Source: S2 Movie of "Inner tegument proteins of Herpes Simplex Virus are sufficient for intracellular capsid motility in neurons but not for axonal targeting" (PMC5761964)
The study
The authors infect epithelial cells and cultured dorsal root ganglion neurons of adult mice with HSV-1 mutants lacking pUL36, pUL37 or pUL20, and compare how viral capsids move in the cytoplasm and whether they are targeted to axons. pUL36 and pUL37 are inner tegument proteins, which associate with the capsid; pUL20 is a viral membrane protein.

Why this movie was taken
It is one of four matching movies in Vero cells (parental virus and three deletion mutants). Here the virus is HSV1(17+)Lox-CheVP26-ΔUL36: the whole UL36 coding sequence is deleted, and mCherry is fused to the small capsid protein VP26, so capsids fluoresce. Cells received 10 pfu per cell and were filmed 8 to 10 h after infection by confocal microscopy, 5 images per second for 48 s. Single panel, mCherry channel only, inverted so that signal is dark on white. Coloured lines are automatic tracks of individual capsids; an open circle marks the front of each track. Colours only separate tracks. Clock in seconds; scale bar 5 µm.

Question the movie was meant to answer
How do capsids move in the cytoplasm of epithelial cells when the virus makes no pUL36?

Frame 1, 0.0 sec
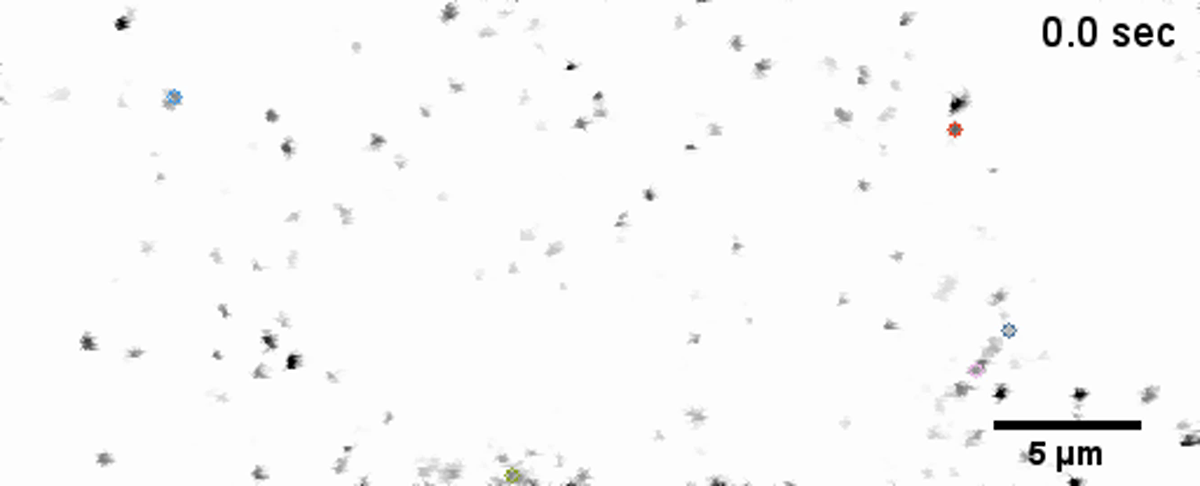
This is the cytoplasm of a Vero cell late in HSV-1 infection, with mCherry-VP26 on the capsid shell reporting each capsid. In wild-type infection, capsids assemble and fill with DNA in the nucleus, cross the nuclear envelope, and enter the cytosol as naked particles. There, or on the way, pUL36 anchors at the capsid vertices and recruits pUL37. Other work links these inner tegument proteins to dynein and kinesin transport along microtubules, and to wrapping of capsids by trans-Golgi or endosomal membranes. A capsid about 125 nm wide diffuses slowly in crowded cytoplasm, so fast, straight, micrometre-long runs would indicate motors. Deleting UL36 asks whether such runs survive without the capsid's own anchor.

At 8 to 10 h, many VP26-positive puncta are already scattered through the field, mostly separate, so capsid assembly does not require pUL36. If these are cytoplasmic progeny, nuclear exit does not either. Some could be incoming particles, which would carry pUL36 if the stock was grown on complementing cells. Darker spots may be small clusters, and faint ones single or out-of-focus capsids. Five capsids carry track markers, two of them close together among a loose string of puncta. A single frame cannot tell whether any are moving.

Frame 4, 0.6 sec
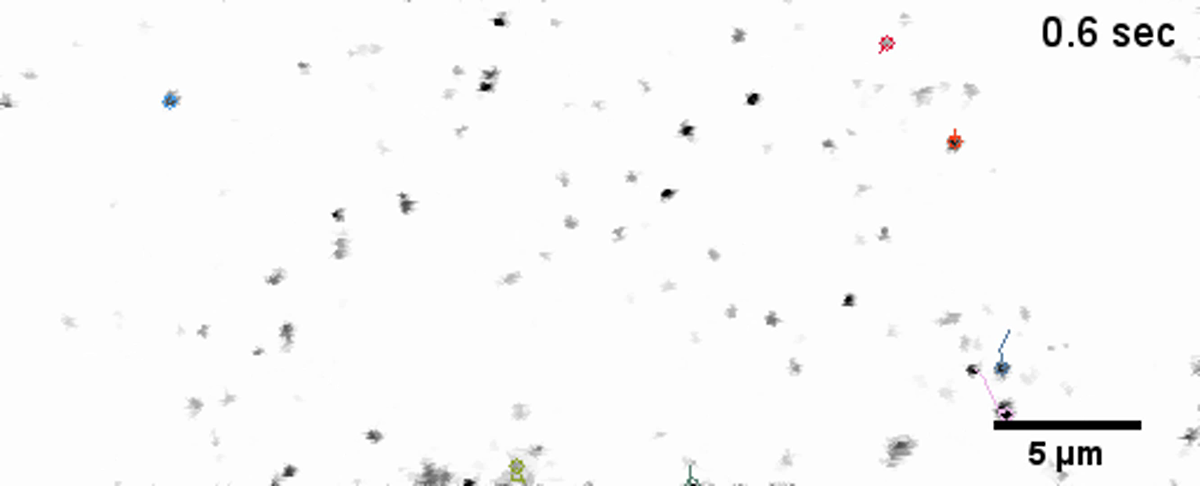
Most capsids move independently, probably by diffusion. After each 0.2 s step only about half of the free VP26 puncta have a counterpart within about 0.75 µm of their old place, and neighbours do not keep their arrangement, which argues against drift of the whole cell. The others probably leave the thin optical section, as the spots that appear and vanish suggest, or move farther. The shifts that can be recovered imply a diffusion coefficient of only about 0.2 to 0.3 µm²/s, some twentyfold below that expected for a 125 nm particle in water, so crowding probably slows these capsids.

A few capsids are more confined. One isolated tracked capsid barely moves, and the clustered VP26 signal near the lower edge persists, so some particles are probably tethered or aggregated. Two neighbouring tracks lengthen by over 1 µm in 0.4 s and then nearly stop. That is far for diffusion at this rate, so they could be brief motor runs, but tracker links between different capsids explain them as well. Sustained straight travel is not yet shown.

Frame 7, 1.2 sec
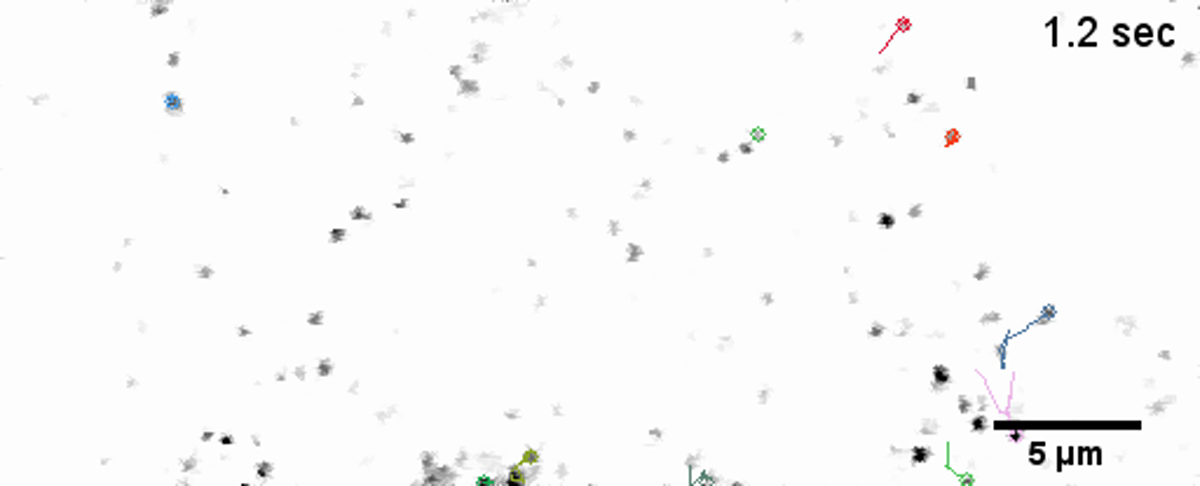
Free capsids wander without holding a course, as expected if random collisions rather than motors move most of them. The two neighbouring tracks I left open as brief motor runs now double back. One capsid reverses and reverses again, each leg over 1 µm in 0.2 s, and the other retraces its path before leaving at an angle. Its last two steps share a direction, about 1.9 µm in 0.4 s, but two steps are too few to show transport. The brightness of the first capsid drops at its far turn, so it either left focus or was confused with a neighbour.

Such steps are much longer than the shifts of most puncta, nearly all under 0.75 µm in 0.2 s, and are comparable to the spacing between neighbouring capsids. Many are therefore probably tracker links between different particles rather than unusually free diffusion.

Other capsids remain restrained: one has stayed in place throughout, another shifts only a few tenths of a micrometre, and the VP26-rich cluster at the lower edge persists. They are probably tethered or aggregated.

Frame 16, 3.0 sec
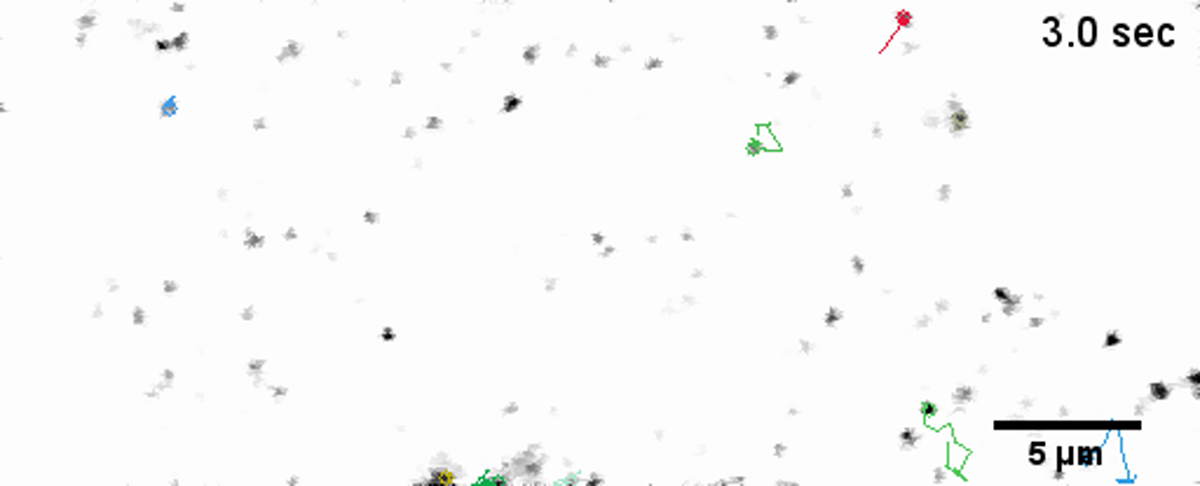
Free capsids still behave as if pushed by random collisions, and none makes a sustained straight run. The capsid whose last two steps shared a direction turns back by 1.6 s, moves to and fro, and its track has ended by 2.4 s. Another, near the lower edge, covers about 2 µm within 0.4 s and then reverses. A third ends about 2.6 µm from its position at 1.2 s, but along a bent path that includes a loop. Its average speed is within the motor range, yet diffusion at the 0.2 to 0.3 µm²/s of most puncta would occasionally carry one of many capsids that far.

Some capsids mix mobility with confinement: one loops about 1 µm and settles near its start, and another stops its wide swings and jitters in place, probably from transient binding or trapping. Two others, and the cluster, stay put. Most free puncta redistribute too quickly to be tracked, so the tracks favour slower capsids. Lack of motor attachment without pUL36 would explain this, but needs the parental movie for comparison.

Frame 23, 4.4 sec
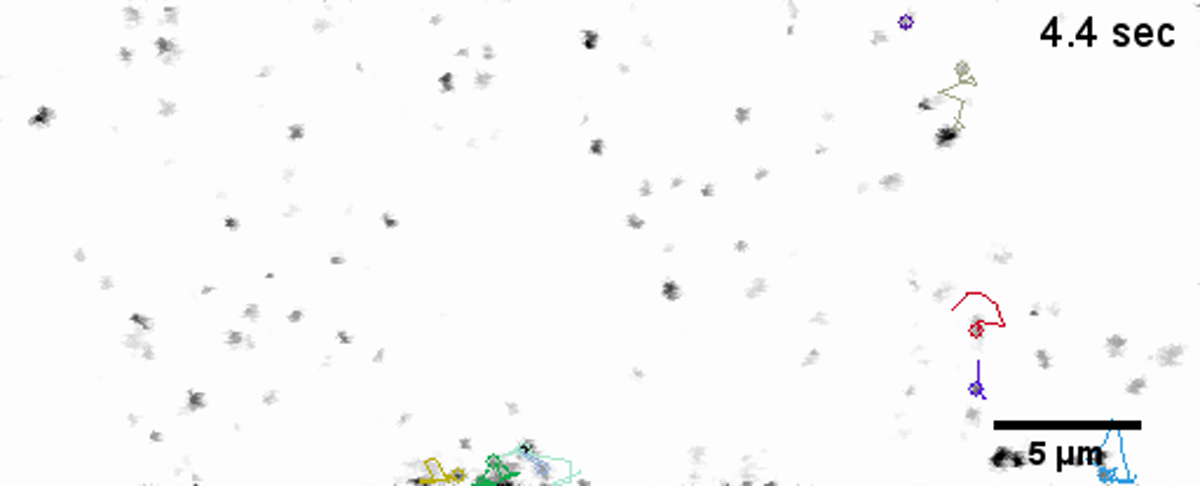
Free capsids are still wandering rather than being carried. The most transport-like path yet is a new track that follows a smooth arc of about 2.5 µm in 0.8 s, but by 4.2 s it has reversed by nearly 1 µm. The capsid's VP26 signal also changes abruptly beside a bright neighbour, so the arc may join different particles. A capsid below it takes two steps in one direction, then backs up. Another, near the lower edge, retraces over 1 µm of its earlier path.

Confinement is often temporary. The looping capsid I described as settling moves off again, comes back, and by 4.0 s has left on the other side, about 1.4 µm from where it first appeared, before its track ends. This is consistent with brief trapping. One still capsid near the upper edge holds its place throughout, although its track is interrupted and restarted. Within the lower-edge VP26 cluster, some tracks now shift by a micrometre or so, which suggests loosely held capsids rather than one rigid aggregate, although crowding makes links there unreliable.

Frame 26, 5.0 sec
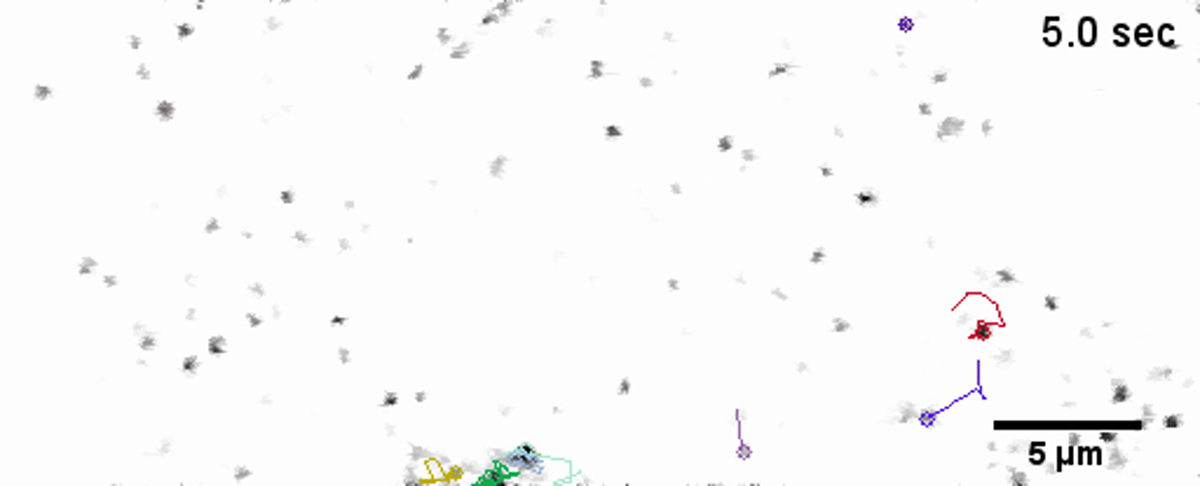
Most capsids still move as diffusing particles, but one now gives the straightest path so far. The capsid below the arc, which had just backed up, takes three steps in nearly one direction, about 2 µm in 0.6 s. Its steps lengthen from about 0.3 to 0.9 µm, reaching over 4 µm/s, at or above the top of the usual microtubule motor range. Diffusion at the 0.2 to 0.3 µm²/s of most puncta would rarely carry a capsid this far, so the path is a candidate for transport, but the lengthening steps equally suggest that the tracker passed to a neighbouring capsid.

The arc capsid has slowed and shuffles within about half a micrometre, so whatever made the arc did not persist; brief trapping is likely. A newly tracked capsid jumps about 1.4 µm in 0.2 s, too fast for an ordinary motor run, so a wrong link is the likelier reading. The still capsid near the upper edge and the VP26 cluster keep their places.

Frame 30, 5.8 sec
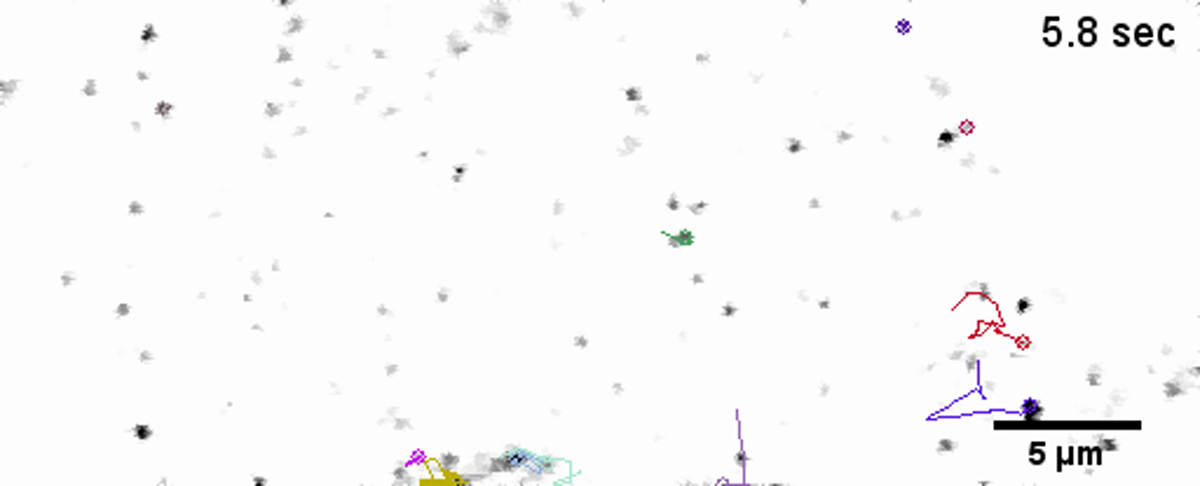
The nearest thing to a motor run has come apart: the candidate capsid reverses almost completely. In its next step it goes back about 1.6 µm in 0.2 s, around 8 µm/s and too fast for an ordinary motor, so neither the reversal nor the earlier straight stretch is likely to belong to one particle.

It then keeps roughly that new direction, ending about 3.5 µm away after 0.8 s. This is as straight as any path so far, but its steps are irregular (about 1.6, 0.6, 1.0 and 0.4 µm). It also ends in a much stronger VP26 signal, so the track probably passed to another capsid or a small cluster. Diffusion at the rate of most puncta would almost never carry a capsid this far in 0.8 s, which also favours linked fragments of different paths, although a brief motor run is not excluded.

The former arc capsid shuffles until 5.6 s, then shifts about 1 µm, consistent with brief trapping and release, though the signal there is faint. A newly tracked mid-field capsid stays within about 1 µm, and the still capsid near the upper edge remains in place.

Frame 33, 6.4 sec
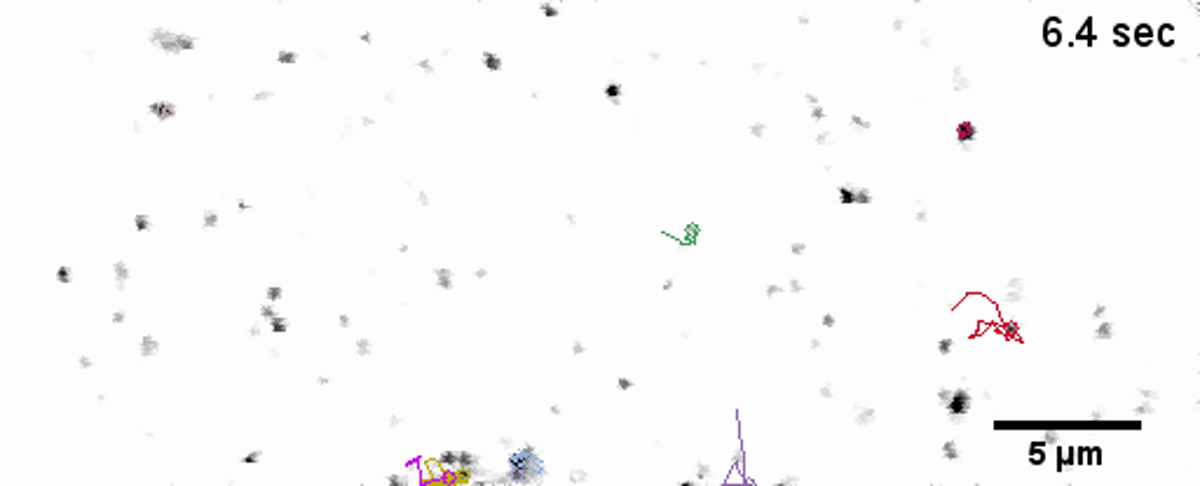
Capsids without pUL36 still show no sustained transport. The candidate capsid stops: after its roughly 3.5 µm excursion it sits in the same place from 5.8 to 6.0 s, and its track has ended by 6.2 s. The strong VP26 signal at its end point is weak 0.2 s later. A brighter particle was therefore probably passing by, or the track had jumped to another capsid, which further weakens any claim of a motor run.

The former arc capsid does not build on its 1 µm shift; it steps back by about half a micrometre and shuffles, as expected for a particle briefly released and then restrained again. The mid-field capsid also changes direction within about 1 µm.

Near the upper edge, a bright capsid or small cluster stays within about half a micrometre while most free puncta rearrange around it, so local confinement probably varies between particles. The long-stationary capsid nearby loses its track by 6.4 s without visibly travelling away, probably through fading or defocus. The lower-edge cluster persists.

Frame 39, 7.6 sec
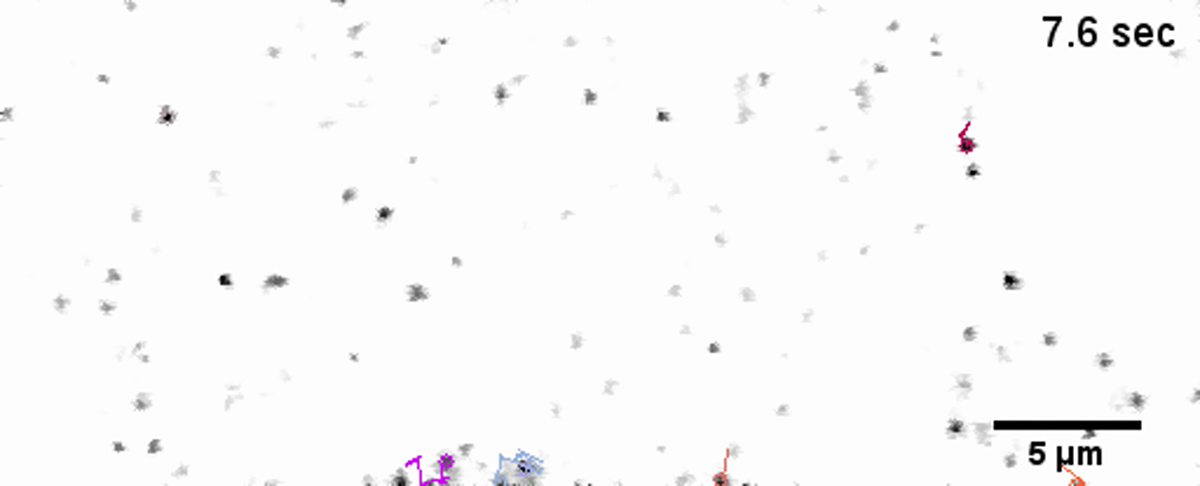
Capsids made without pUL36 still show no directed runs; the tracked ones alternate between short jumps and pauses. The mid-field capsid shifts about 1 µm by 6.6 s, holds, steps about 0.7 µm sideways, then holds until 7.4 s. A motor would be expected to continue along a path, whereas this fits release and retrapping between obstacles or weak binding sites, although its faint VP26 signal allows a wrong link. The bright particle near the upper edge creeps about 0.5 µm by 6.8 s and then stays put while other puncta pass beside it.

Beside the former arc capsid's last position, a strong VP26 spot stays within about 0.6 µm, fades by 7.2 s, vanishes, and reappears at nearly the same place at 7.6 s. It could be a confined capsid moving in and out of focus, or a second capsid.

New tracks near the lower edge show only one or two steps, too few to classify, and the cluster persists there.

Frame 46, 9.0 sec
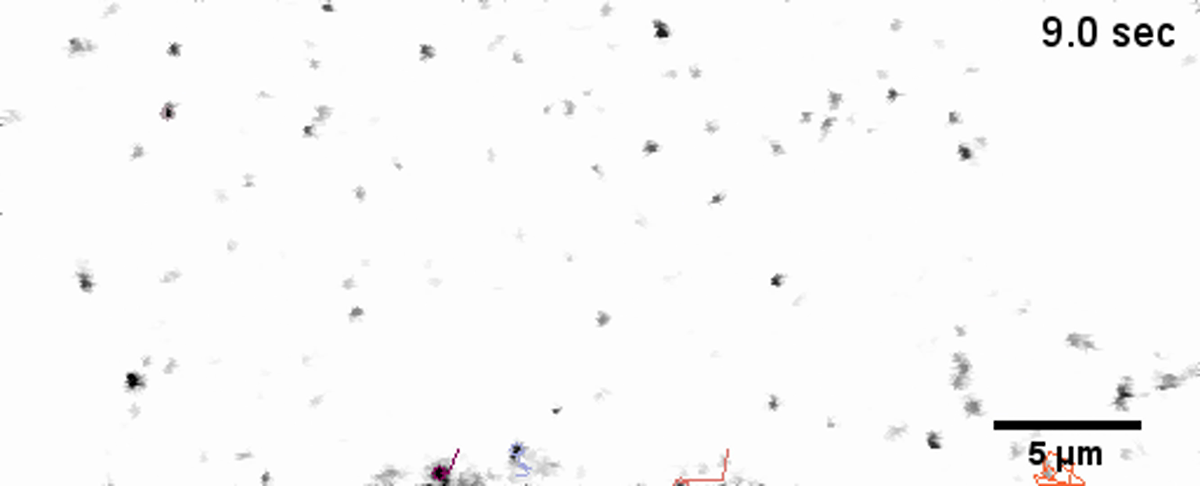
Restraint, not transport, is what the tracks capture here, while most free capsids still rearrange too quickly to follow. The bright particle near the upper edge stays within about 0.3 µm to 9.0 s, even after its track ends by 8.4 s, so a lost track need not mean departure. A second still capsid holds its position as its VP26 signal weakens and recovers, probably through a small axial shift. Such particles may be tethered or caught in a tight pocket.

At the lower edge, one capsid reverses repeatedly within about 1.7 µm and another shifts about 1.6 µm in 0.2 s, then holds. That shift is too fast for an ordinary motor and runs along the field boundary, so a wrong link is likely. A track that seems to jump 0.9 µm into the cluster lands on a bright spot already there at 8.6 s, so it probably switched particles. Two strong puncta touching at 8.6 s do not visibly travel on as a pair, consistent with a chance encounter.

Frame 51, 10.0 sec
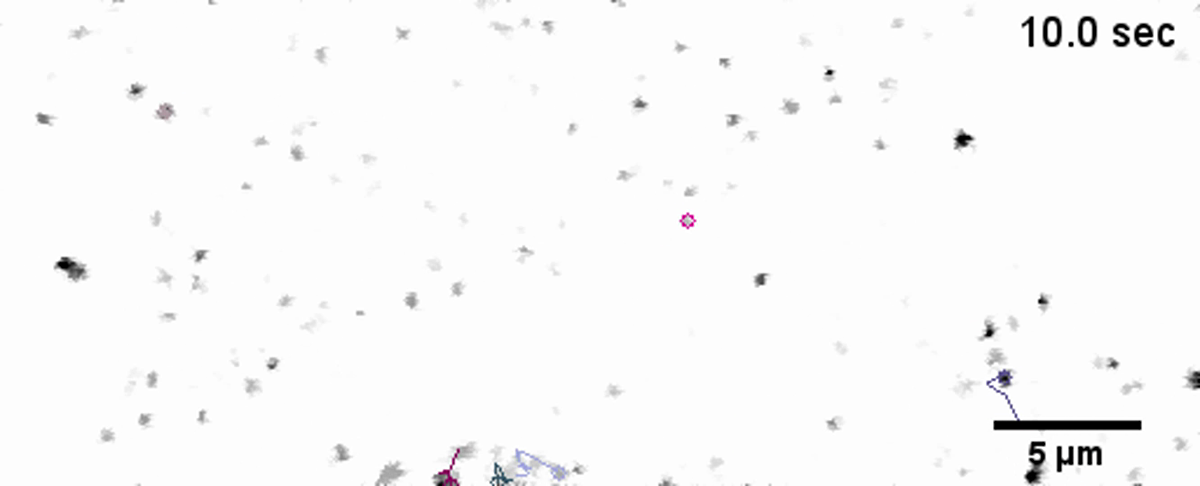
A newly tracked capsid toward the lower edge again looks diffusive: it starts by moving about 1 µm and then 0.6 µm in roughly one direction. It then turns back sharply at 9.8 s and has almost stopped by 10.0 s. A motor following a microtubule could pause or reverse, but a steady run is absent, so collisions and brief trapping explain the path more simply. Its VP26 signal strengthens at the end, so it may have moved into focus or been confused with a brighter neighbour.

The long-tracked capsid at the upper left, in place since the movie began, shifts only about 0.1 µm all second while dimming, which fits tight tethering with a small axial shift. Two untracked, unusually strong puncta at opposite sides also remain local, one within about 0.5 µm and one within about 1 µm. The first is the bright particle near the upper edge that has held its place since about 6 s. Small capsid clusters, slowed by their size, are a possible reason.

Within the lower-edge cluster, one capsid stays while another track jumps about 1.6 µm in 0.2 s, probably a wrong link.

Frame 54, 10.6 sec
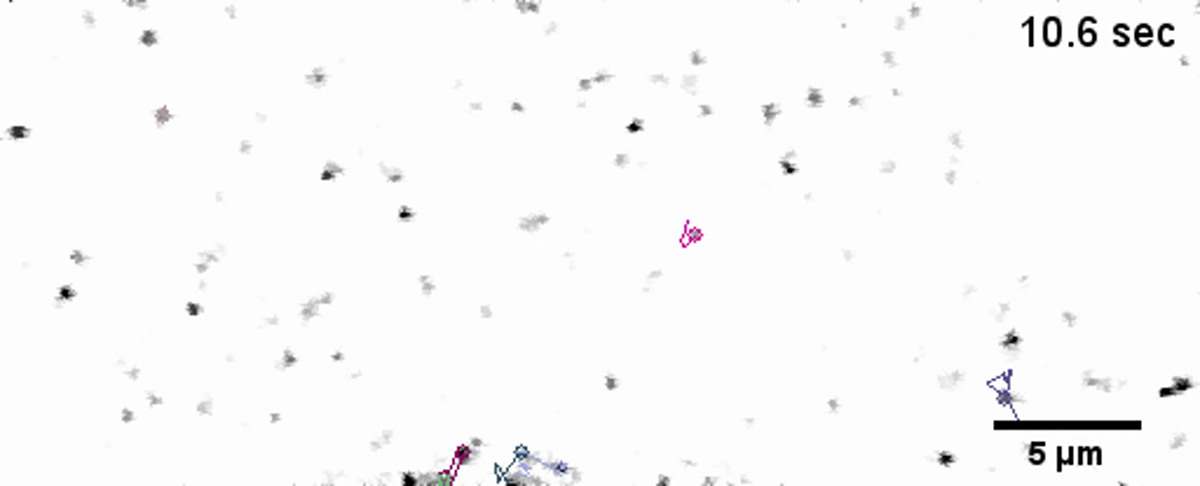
The lower capsid that had almost stopped at 10.0 s behaves as if briefly held and then released. It shifts only a few tenths of a micrometre until 10.4 s, then steps about 0.9 µm back the way it came from its last position. That single step shows no continuing run. Its VP26 signal drops by 10.2 s, so the earlier brightening was probably a passing neighbour or a focus change. The mid-field tracked capsid turns through a small loop and ends about 0.5 µm from its start, again a random-looking path.

My reading of the two strong puncta as slow clusters now looks weaker: both fade within 0.4 s, although the one near the upper edge had held its place for about 4 s. They probably left the optical section or, if they were groups or chance overlaps of capsids, separated.

The long-tracked capsid at the upper left still moves only about 0.1 µm. In the lower-edge cluster, one track shifts about 1 µm and then holds, while another retraces its earlier path; wrong links remain possible there.

